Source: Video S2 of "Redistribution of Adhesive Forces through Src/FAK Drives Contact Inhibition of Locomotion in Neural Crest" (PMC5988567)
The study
The authors culture cranial neural crest cells from Xenopus laevis embryos on fibronectin, film pairs of cells that have collided, and use traction force microscopy and laser ablation to study the forces on the substrate and between the cells.

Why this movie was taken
It is a control for photodamage in experiments where the laser is aimed at cell-cell or cell-matrix adhesions. Two panels, each a pair of cells in contact, with no drug treatment: left, labelled Cytosol, the laser is aimed at the cytosol; right, labelled Free membrane, at the membrane of a free edge away from the contact. Red (mRFP) is membrane RFP, which outlines the cells. Ablation (405 nm) lasts 30 s from time 0. Confocal, 60x lens, one frame every 30 s; the printed clock runs from -00:30 to 03:00 (min:s). The sequence is played twice; on the second repeat a cyan box marks the ablated area. No scale bar is given.

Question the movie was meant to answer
What happens to the two cells, and to the length of the contact between them, after the laser is aimed at the cytosol or the free membrane?

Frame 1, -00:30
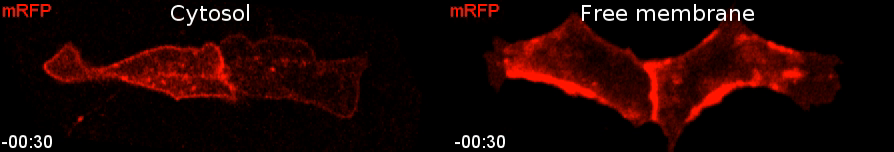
Each panel holds two cranial neural crest cells that have collided on fibronectin and are still joined. From other work, such cells form a transient N-cadherin junction, lose Rac1 activity and protrusions at the contact, and gather protrusions, matrix adhesions and traction at their free edges until these forces break the junction (PMC4552721). If adhesions balance these forces, cutting them should upset the balance. This control asks whether laser exposure of cytosol or free membrane does so by itself.

Before ablation, both contacts are intact: membrane RFP forms a continuous, bright line between the cells, as expected where two membranes lie together. In the Cytosol pair, the brighter cell narrows to a thin neck ending in a small terminal lobe, which could be a protrusion or a retracting tail. Its dimmer partner, probably with less reporter, has a broad far margin and bulges out in two wide, faint lobes along one flank, the nearer one right beside the junction, so it is protrusive close to the contact too. The Free membrane pair has inwardly curved edges between pointed corners, as expected of a contractile cortex strung between adhesion sites, and a thin, dim lamella at each end far from the contact. These shapes suggest tension, but RFP measures neither force nor adhesion. The contact lengths here are the baseline.

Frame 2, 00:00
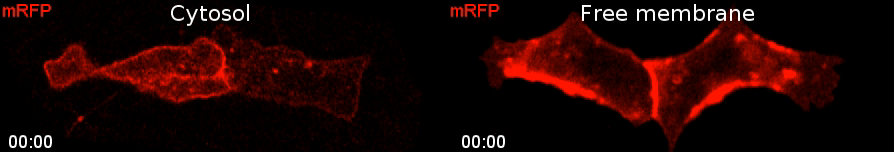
Both pairs stay joined as the 30 s laser exposure begins, so changes up to this frame are probably mostly the cells' own activity rather than a response to light. In the Cytosol pair, both cells remodel beside the junction. The brighter cell's small shoulder swells into a larger, smoothly rounded lobe, while its opposite corner draws in, so the junction-facing membrane becomes more curved. The dim partner withdraws about half the area of its broad flank lobe, and the lobe next to the junction rounds up into a small dome beside the brighter cell's swelling. Rounded swellings could be blebs, driven by cortical contraction, and the flank lobe could be a lamella collapsing; membrane RFP cannot identify the actin behind them. The contact may have shortened where the corner withdrew, but the dim partner makes its ends hard to place, so this baseline already drifts.

The Free membrane pair barely changes: its contact stays continuous and similar in length, and its concave edges persist. Neither pair shows recoil or separation, so the junctions and matrix anchorage are still holding.

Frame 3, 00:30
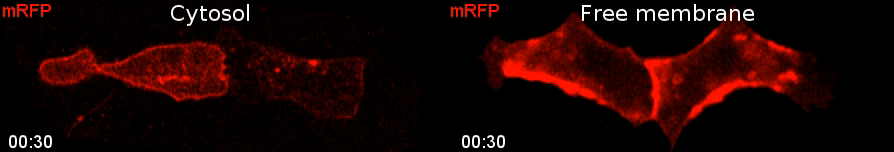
By the end of the exposure neither pair has visibly recoiled, though the Cytosol junction is harder to read. The laser was aimed at the dim partner just beside the contact, and membrane RFP there falls by about half while the cytoplasm farther along the same cell keeps its brightness, as expected of local bleaching. A faint signal still lies against the brighter cell's edge, so the partner probably still reaches it. In another movie of this study, a cell targeted beside its contact darkens in the same way while bright field shows its body still filling the gap. A small detachment cannot be excluded. The partner also continues to withdraw its flank lobe, which began before the exposure, so its edge there is now nearly straight; its far margin holds.

The brighter cell resorbs its rounded lobe, and its junction-facing edge becomes squarer and scalloped, with short points toward the partner, perhaps remaining attachments with membrane drawn in between them. The contact line becomes patchier, perhaps partly from bleaching. At its other end, the terminal lobe extends slightly outward.

In the Free membrane pair, the contact keeps its length and the concave edges hold. The targeted lamella, at one cell's end far from the contact, loses about three quarters of its membrane RFP, so its margin is hard to see: bleaching or slight retraction, without disturbing the junction.

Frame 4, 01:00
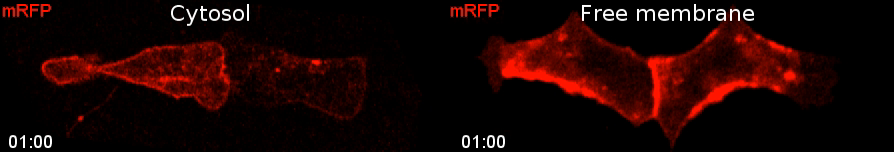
Half a minute after the exposure ends, neither pair has recoiled or visibly separated. In the Cytosol pair, the brighter cell pushes out a broad, rounded lobe from one corner beside the junction, while its far terminal lobe narrows and draws in slightly. A second swelling near the contact within a minute fits ongoing cortical remodelling: pressure from actomyosin contraction could drive a bleb, or actin polymerisation a small lamella. Because an earlier lobe formed as the exposure began, this one need not be a laser response.

The scallops along its junction-facing edge become shallower, but two bright membrane patches persist there, so they may still be attachment points. The dim partner holds its far margin and puncta, showing no collapse, and its targeted zone begins to brighten; the contact's length remains hard to measure beside its faint edge.

In the Free membrane pair, the targeted lamella becomes visible again out to nearly its original margin, though still dim. Its apparent loss was therefore mostly bleaching, with unbleached membrane reporter probably diffusing back in, although quick re-extension of a small part is possible. The contact stays continuous and equally long while one end shifts and its bow flattens, so exposing a free edge has not visibly upset the balance of forces.

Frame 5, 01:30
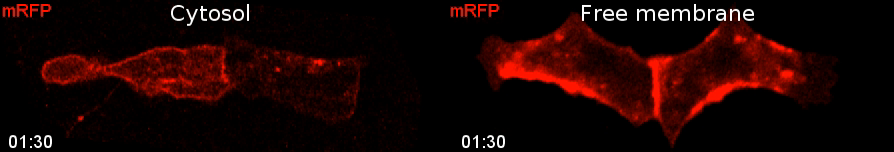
The Cytosol pair stays joined while the brighter cell keeps reshaping its cortex. Within 30 s it takes back the rounded lobe beside the junction, leaving a straighter junction-facing edge, and a shallow new bulge forms on the same flank nearer the neck. Such brief swelling and withdrawal fits pressure-driven blebbing followed by cortical contraction, though short-lived actin protrusions remain possible. The terminal lobe regains some roundness, so its earlier narrowing was not a steady retraction.

In the dim partner, faint membrane RFP continues to refill the dark zone beside the contact. Lateral diffusion of unbleached reporter could do this, which strengthens bleaching over detachment as the cause of the gap. Its far margin draws in only slightly, and the straighter contact shows no clear shortening.

The Free membrane pair keeps its contact length and curved edges a minute after exposure ended, with no sign of delayed recoil or separation. The cell that was not targeted broadens the thin lamella at its end far from the contact, a slow outward spread that began before the exposure. This fits protrusion at a free edge, as expected of a cell polarising away from its neighbour, and bears no obvious relation to the laser.

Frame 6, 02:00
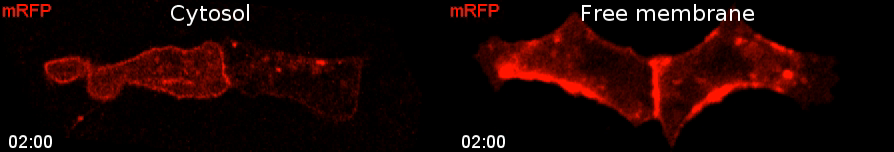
The brighter cell of the Cytosol pair now remodels the end farthest from its partner. Within 30 s its thin neck fills out into a smooth, rounded lobe bulging to one side, while the terminal lobe beyond becomes slightly smaller and flatter, with a tight constriction between them. The speed and smooth outline favour a bleb: actomyosin contraction probably squeezes cytoplasm into a region of weak cortex. The neck gains several times more outline area than the terminal lobe loses, so that lobe alone is an unlikely source; the main cell body shrinks a little too and could supply more, though area is not volume. Similar swellings came and went beside the junction, so contractile activity seems to be distributed through the cell, although a broad actin-driven protrusion is still possible.

At the junction, the brighter cell's edge becomes a little more wavy and one corner rounds out, but the cells have not pulled apart and the contact shows no clear shortening. The dim partner keeps its far margin. The Free membrane pair keeps its contact as long as before, and the untargeted cell's outer lamella advances slightly farther, so neither exposure has triggered rapid separation 90 s after it ended.

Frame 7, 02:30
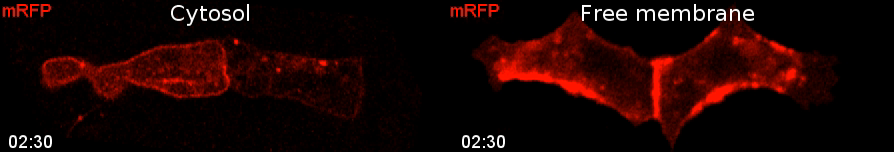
The brighter cell of the Cytosol pair partly reverses the swelling it made half a minute ago. The rounded lobe at its neck draws in and tapers, while the terminal lobe beyond moves slightly outward and the tight constriction between them opens into a short, sloping bridge. This opposite behaviour of two connected compartments fits cytoplasm being pushed between them as cortical contraction shifts along the cell, and it favours a bleb-like swelling over a stable actin-driven protrusion, though flow itself is not visible. Membrane RFP gathers in a bright spot where the bridge meets the terminal lobe, probably folded or bunched membrane.

The junction-facing edge straightens slightly and keeps about the same length, and the dim partner holds its far margin, so this remodelling is not pulling the cells apart. The Free membrane pair keeps its contact and concave edges unchanged. Two minutes after exposure ended, both pairs remain joined, as expected if their load-bearing adhesions were spared.

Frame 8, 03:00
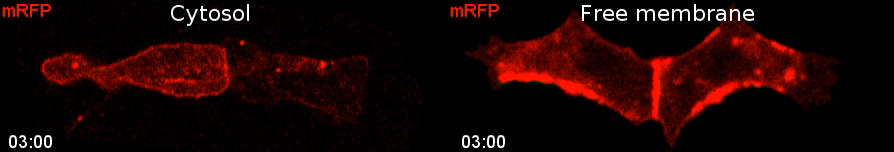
The brighter cell of the Cytosol pair continues to even out its far end. The neck swelling draws in further and the bridge to the terminal lobe widens, so the two compartments now join through a smoother taper. More than half of the swelling's added area is now gone a minute after it appeared, as expected if a bleb-like bulge is pulled back by a recovering contractile cortex. The bright membrane spot now lies inside the terminal lobe's outline, so internal membrane, such as a vesicle, fits better than a bunched surface fold. A faint thread, present since the first frame, runs from a punctum that has never moved to the shrinking neck bulge; it is probably a retraction fibre still anchored to fibronectin.

The junction-facing edge is straight, and the partner holds its far margin and bulges out again along its lower edge in the zone that was bleached, so the targeted cytoplasm can still support shape change. In the Free membrane pair the contact is unchanged in length, while the untargeted cell extends a pointed protrusion from its outer lamella, directly away from its neighbour. From other work, migratory neural crest cells in contact protrude at their free edges (PMC4552721). Two and a half minutes after exposure, neither pair has separated or clearly shortened its contact, so light on cytosol or free membrane alone does not visibly release the tension these adhesions probably carry.

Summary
When cranial neural crest cells collide, they are known from other work to form a transient N-cadherin junction; protrusions and matrix adhesions then polarise to the free edges, and traction breaks the junction (PMC4552721). Here both pairs start joined (-00:30) and are still together at 03:00.

In the Cytosol pair, the laser is aimed at the dim partner just beside the contact. Membrane RFP there halves by 00:30 while farther cytoplasm keeps its signal, then refills from 01:00 on, as expected of bleaching and diffusion. Both cells were already remodelling: the partner withdraws its flank lobes from -00:30 to 00:30, and the brighter cell's lobes rise and fall beside the junction from 00:00 to 01:30, then its neck swells at 02:00 and tapers by 03:00. Much of this activity is probably the cells' own, although a contribution from light cannot be excluded.

In the Free membrane pair, the targeted outer lamella loses about three quarters of its RFP and is visible again by 01:00 with nearly its original outline. The contact and concave edges persist, and the untargeted cell slowly extends its own outer lamella. Neither pair shows recoil, which suggests that the load-bearing adhesions survived, though membrane RFP reports neither adhesion nor force.

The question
Neither pair separates during the 30 s exposure or the following 2.5 minutes. The Free membrane pair answers clearly: its contact stays continuous and its length varies by only about 3%. The Cytosol pair answers only partly. A corner of the contact drew in around -00:30 to 00:00, before the light had time to act, and afterwards there is no clear shortening, but the partner's faint, bleached edge makes the length uncertain by perhaps a sixth and a small detachment cannot be excluded. Overall, the movie supports the exposure being harmless to the contact for this period. With one pair per condition it cannot show how ablating adhesions differs. In another movie of the study, with FAK inhibited and the laser aimed beside the contact, the contact looks about a fifth shorter within minutes, close to the uncertainty in the Cytosol pair.

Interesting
First, the brighter Cytosol cell's neck swells at 02:00, and more than half of the added area is gone by 03:00. The terminal lobe shrinks and regrows slightly in opposition, but by too little to supply the swelling by itself, so contractile pressure may also push cytoplasm out of the cell body into a bleb-like bulge. I am moderately confident; imaging F-actin and myosin with a volume marker, with and without blebbistatin, would test it.

Second, the untargeted cell of the Free membrane pair enlarges its thin outer lamella by roughly 40% in area between -00:30 and 03:00 and ends with a pointed protrusion aimed away from its neighbour. This could be the repolarisation that precedes separation, or ordinary lamella fluctuation. The spread is clear, its meaning uncertain; a Rac1 sensor with traction maps, followed until the cells part, would tell.

Third, that pair's contact is bowed from -00:30 and straightens, mostly by 01:00 to 01:30, without changing length. Rising junctional tension or more balanced pulling could straighten it. My confidence in the shape change is fair, in its cause low; measuring curvature across many untreated pairs alongside traction forces, then cutting the junction to measure recoil, would test this.

